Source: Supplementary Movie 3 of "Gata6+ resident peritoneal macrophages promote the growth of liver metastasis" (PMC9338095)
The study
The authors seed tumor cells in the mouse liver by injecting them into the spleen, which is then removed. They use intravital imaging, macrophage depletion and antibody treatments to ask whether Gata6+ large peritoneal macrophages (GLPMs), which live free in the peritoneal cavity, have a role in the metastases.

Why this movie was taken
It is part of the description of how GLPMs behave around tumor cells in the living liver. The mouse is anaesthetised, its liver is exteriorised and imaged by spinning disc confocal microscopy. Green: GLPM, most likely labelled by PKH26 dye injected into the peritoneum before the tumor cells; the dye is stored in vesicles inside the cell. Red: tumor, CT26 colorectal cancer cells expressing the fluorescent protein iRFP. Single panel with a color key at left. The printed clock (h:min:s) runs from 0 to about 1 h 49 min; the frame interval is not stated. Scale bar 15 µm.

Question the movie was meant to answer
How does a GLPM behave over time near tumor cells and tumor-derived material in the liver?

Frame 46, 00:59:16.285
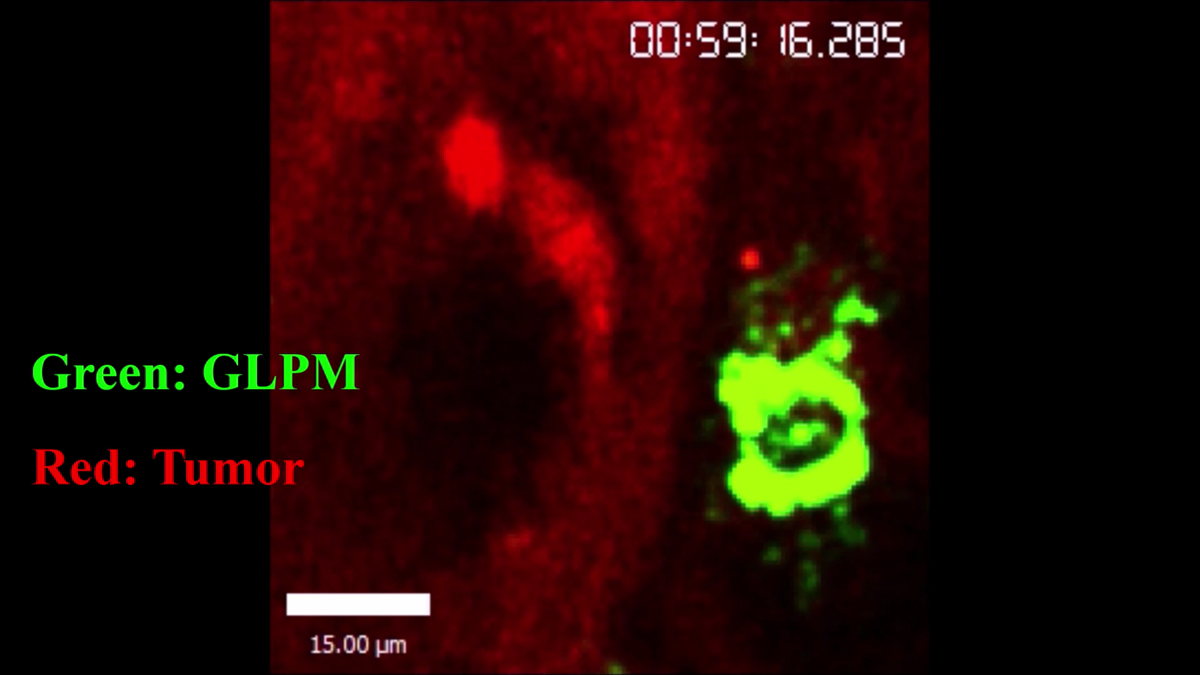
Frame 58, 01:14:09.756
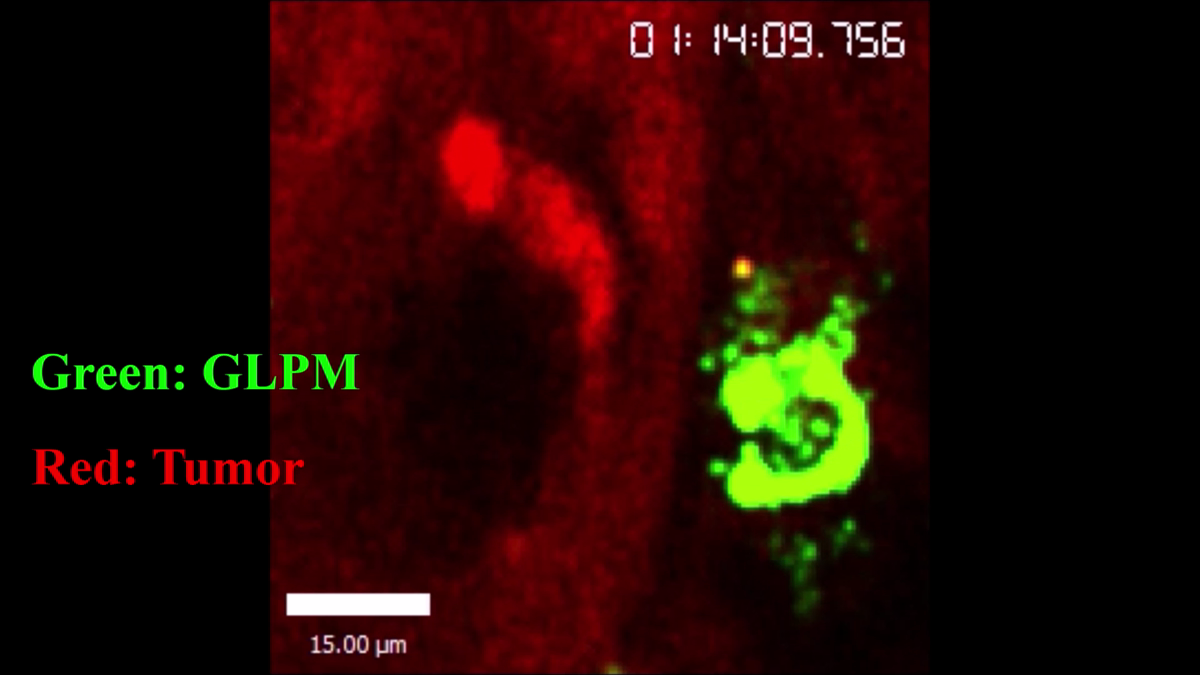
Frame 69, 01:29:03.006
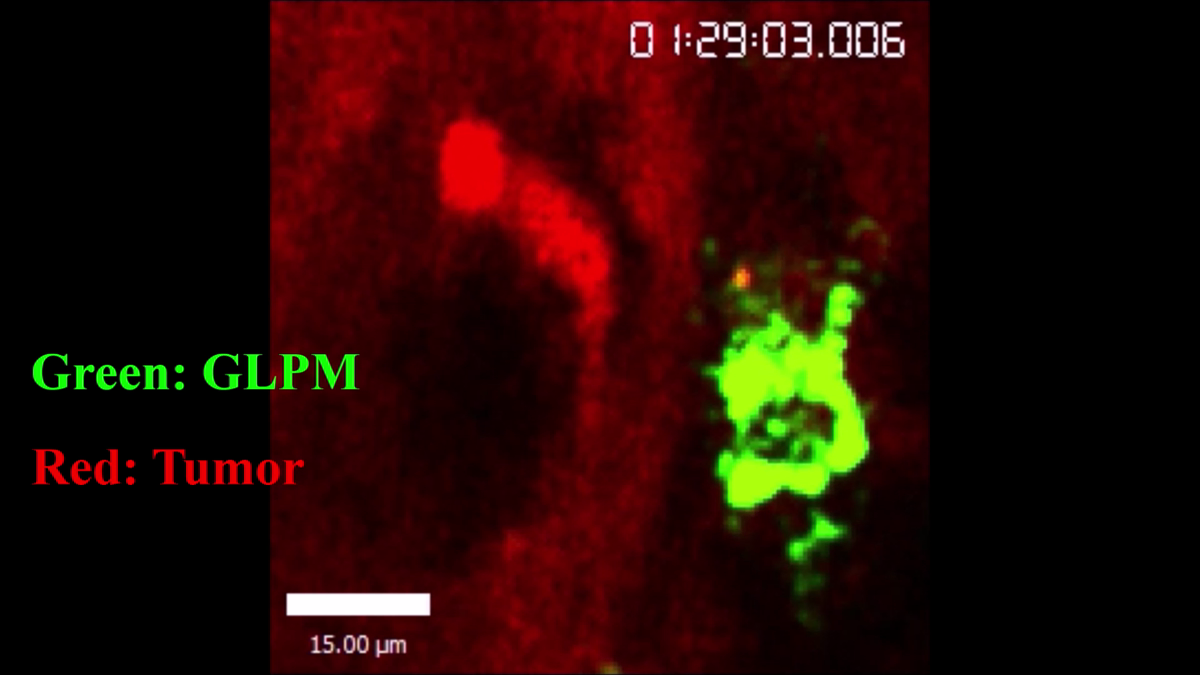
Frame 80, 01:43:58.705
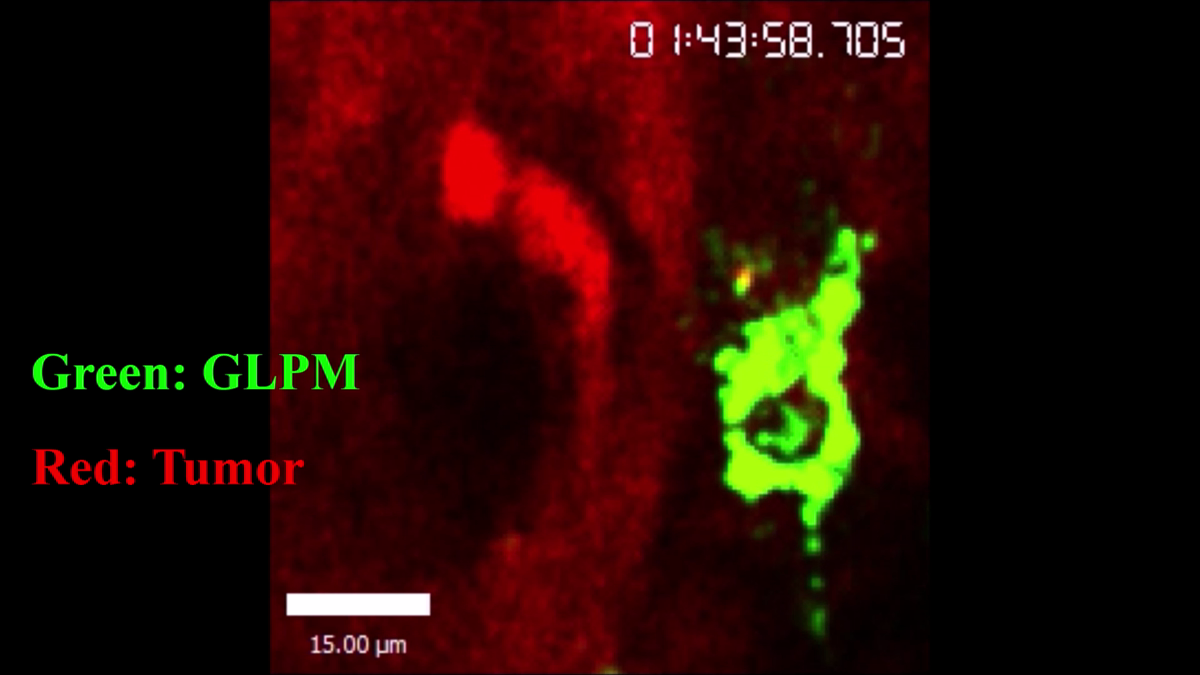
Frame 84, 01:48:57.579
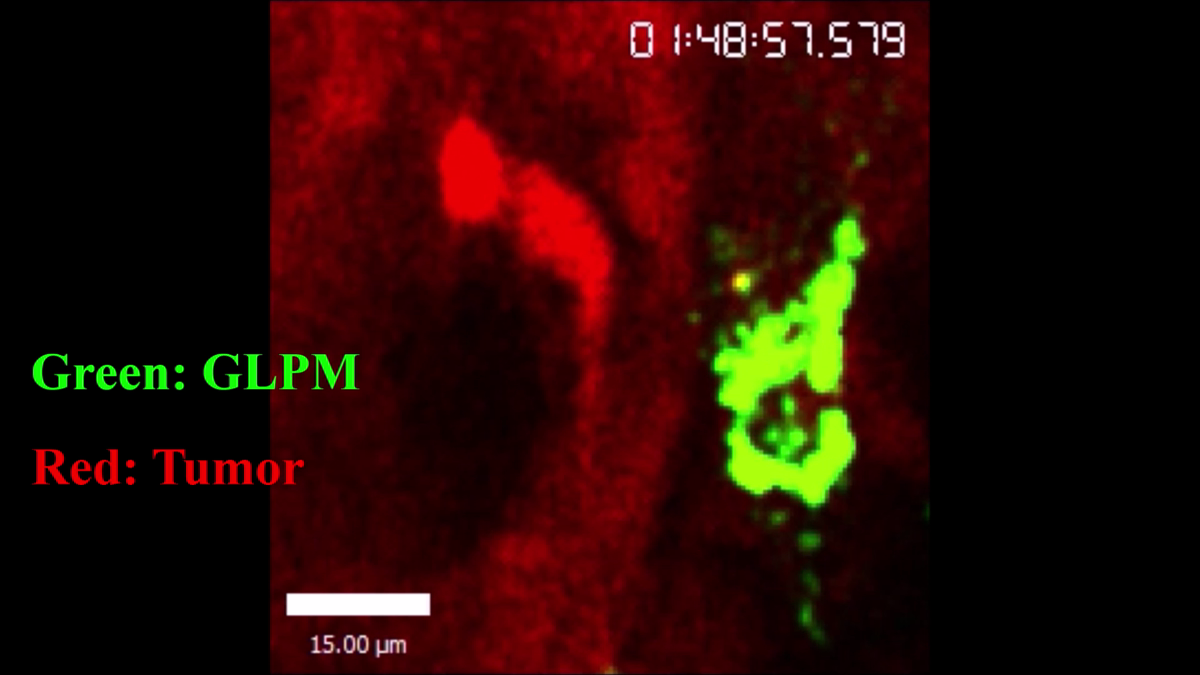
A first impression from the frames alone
Dye may mark maturation of a peripheral compartment that already held the particle, rather than first contact. Seen: faint PKH26 puncta lie around the gap from the first frame, the particle barely moves for over an hour, and dye then overlaps it from about 1:11 while the dense body stays well away. Dim dye is later present on its far side. Established: PKH26 here is mostly vesicular, so a thin lamella may be invisible, and phagosomes gain membrane by fusing with vesicles after sealing. Inference: the particle may already have been on or inside an undyed lamella, so the overlap could report vesicle delivery to a peripheral phagosome that is not carried inward. Fresh contact, dye transfer to the particle's surface, or a vesicle above or below it remain possible. The alternatives change when uptake is said to begin.

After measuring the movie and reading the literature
Macrophage dye settles on a waiting tumor particle
In one filmed macrophage, a nearly still tumor particle gained a bright spot of the cell's dye after about 70 minutes as a dimly stained arm grew up to it; the simplest reading is ordinary reaching-out and capture, but the movie cannot tell when unstained membrane first touched or enclosed the particle.

The test that would decide this question, a membrane marker or a check of whether the particle is still reachable from outside, cannot be run on this movie. What follows concerns 1 particle beside 1 macrophage; the paper reports n = 4 but shows only this one.

The first reader's description is mostly right. The file holds 45 distinct images about 2.5 min apart. For about 70 min the particle lies 7-10 µm from the bright cell body and hardly moves, about 0.5 µm/h in the lab frame. Dye on it then climbs from 43 to 206 grey levels between 69 and 77 min and stays in 15 of 15 later images; most equally distant control points do not hold dye. Simple colour leak is not the cause, because red tumor of similar brightness reads zero green.

One part needs correcting. The body does not stay well away: the gap falls to about 4-5 µm, mainly because the cell extends. The particle itself moves only 0.6-0.7 µm closer relative to tissue. The movie ends 37 min after overlap, so later inward transport is unknown.

How the dye arrives favours capture by an arm. Moderately bright dye connected to the body is 5.7-9.5 µm away in 23 of 24 images to 57 min, about 2 µm away at 64-69 min and at the particle by 72 min, arriving from the body side. Dye beyond the particle appears afterwards, mostly from 87 min. Capture by protrusions is known in microglia, fly macrophages and cultured macrophages.

Several measurements pull the other way. The dye on the particle is a discrete bright spot joined to the body by a bridge of only 7-48% of its brightness, which is also how vesicle delivery would look. Fainter dye had come within 2.4-3.1 µm earlier and withdrawn, and dyed puncta lay within 3 µm in 18 of the first 29 images. Three of four drift references put the start of inward motion near 57 min, before the dye; the fourth does not. These make earlier contact by unstained membrane plausible. They do not show enclosure: no dye lies beyond the particle before overlap and no red haze favours its near side. Seventy minutes parked would also be long for a phagosome.

The paper shows this cell in Fig. 5b and calls it uptake. Seen: dye joins the particle at about 72 min and stays. Untested: first contact, enclosure and mechanism. The hidden-phagosome reading remains possible, about 0.14. It is a fair caveat about the dye, with low interest as biology.

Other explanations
A. Particle already sealed in an undyed peripheral phagosome, dye = vesicle delivery (about 0.15). For: discrete bright spot; vesicular PKH; very faint dye (grey 8) within about 2.5 µm from about 20 min; possible early motion. Against: green on the far side is 0 to 72 min, though colour subsampling near a red spot may hide dim green; arrival coincides with arm growth; phagosomes usually move slowly for only minutes before going inward, against 70 min here. Its test (membrane or accessibility) cannot be run.
B. Undyed lamella or filopodium touching but not enclosing the particle clearly before 60 min (about 0.15). For: the same near approaches; filopodium-bacterium contacts can last up to 40 min before pick-up. Against: nothing visible there; unmixed red is raised between the arms (40-51 versus 24-31 above) but is equal on near and far sides right around the particle; at 18-26 px it is if anything higher on the far side. Test cannot be run.
C. Dyed vesicle above or below the particle (about 0.05). For: single plane; green peak often 0.3-1 µm off the red. Against: 15 of 15 later images.
D. Dye transfer to the particle surface without enclosure (about 0.05): not excluded. Simple colour bleed is rejected: red tumor gives green 0 and unmixed red persists on the particle, though it falls from about 205 to 130-160.

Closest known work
NEAREST: PMC9338095 (source, opened): same event, shown as uptake. Left as new here: only a timed track and the caveat that dye arrival need not be first contact.
NEAREST IN MECHANISM: PMC9674339 (opened): zebrafish microglia form phagosomes at tips of extensions averaging 20 µm and carry them to the body, with polarised vesicular trafficking. Same: remote capture plus vesicle traffic. Differs: membrane reporter, cell, species.
PMC7262594 (opened): Drosophila macrophages, filopodial phagocytosis draws debris in. Differs: actin markers, species.
PMC3791455 (opened): a filopodium holds a surface-bound bacterium up to 40 min before lamellipodial pick-up. Differs: cultured cells, bacteria.
PMC9512794 (opened): phagosomes move inward after minutes; those held at the periphery mature poorly. Bears on rival A.
PMC7948798 (opened): mouse macrophage cups can start from filopodia; minutes-scale, opsonised red cells.
PMC4553390 (opened): zebrafish microglial protrusions tipped with phagocytic cups, body then shifts.
PMC8674319 (opened): GATA6+ cavity macrophages at gut injury; no particle uptake in the passages read.

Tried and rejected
Motion before dye as proof of earlier attachment: break at 57 min (CI 50-64, 50-64 and 47-64) with three overlapping tissue references, but 54 min (CI 20-92) with the dark-hole reference, whose pre-dye offset is only about 0.1 µm. Non-rigid drift makes this undecided; counted as weak evidence against my reading.
Arm continuity as proof of first contact: the bridge is dim and breaks at some thresholds, so narrowed.
Narrow band as drift reference: differs by 25 px or more in y, rejected; it would give 2.5-3.6 µm inward shift.
Jitter to tell whether the particle rides with tissue or cell: 0.56 versus 0.60, no discrimination.
Red haze as an undyed lamella around the particle: no near-side excess.
Nucleus tracking: the tracker stayed fixed for 23 images, unreliable.
Connected-dye distance of 0 at grey 8 at 77 min or later is trivial, but one at 31 of file frames (k16) is a lone outlier.
First two crops missed the particle; two scripts failed and were rerun.

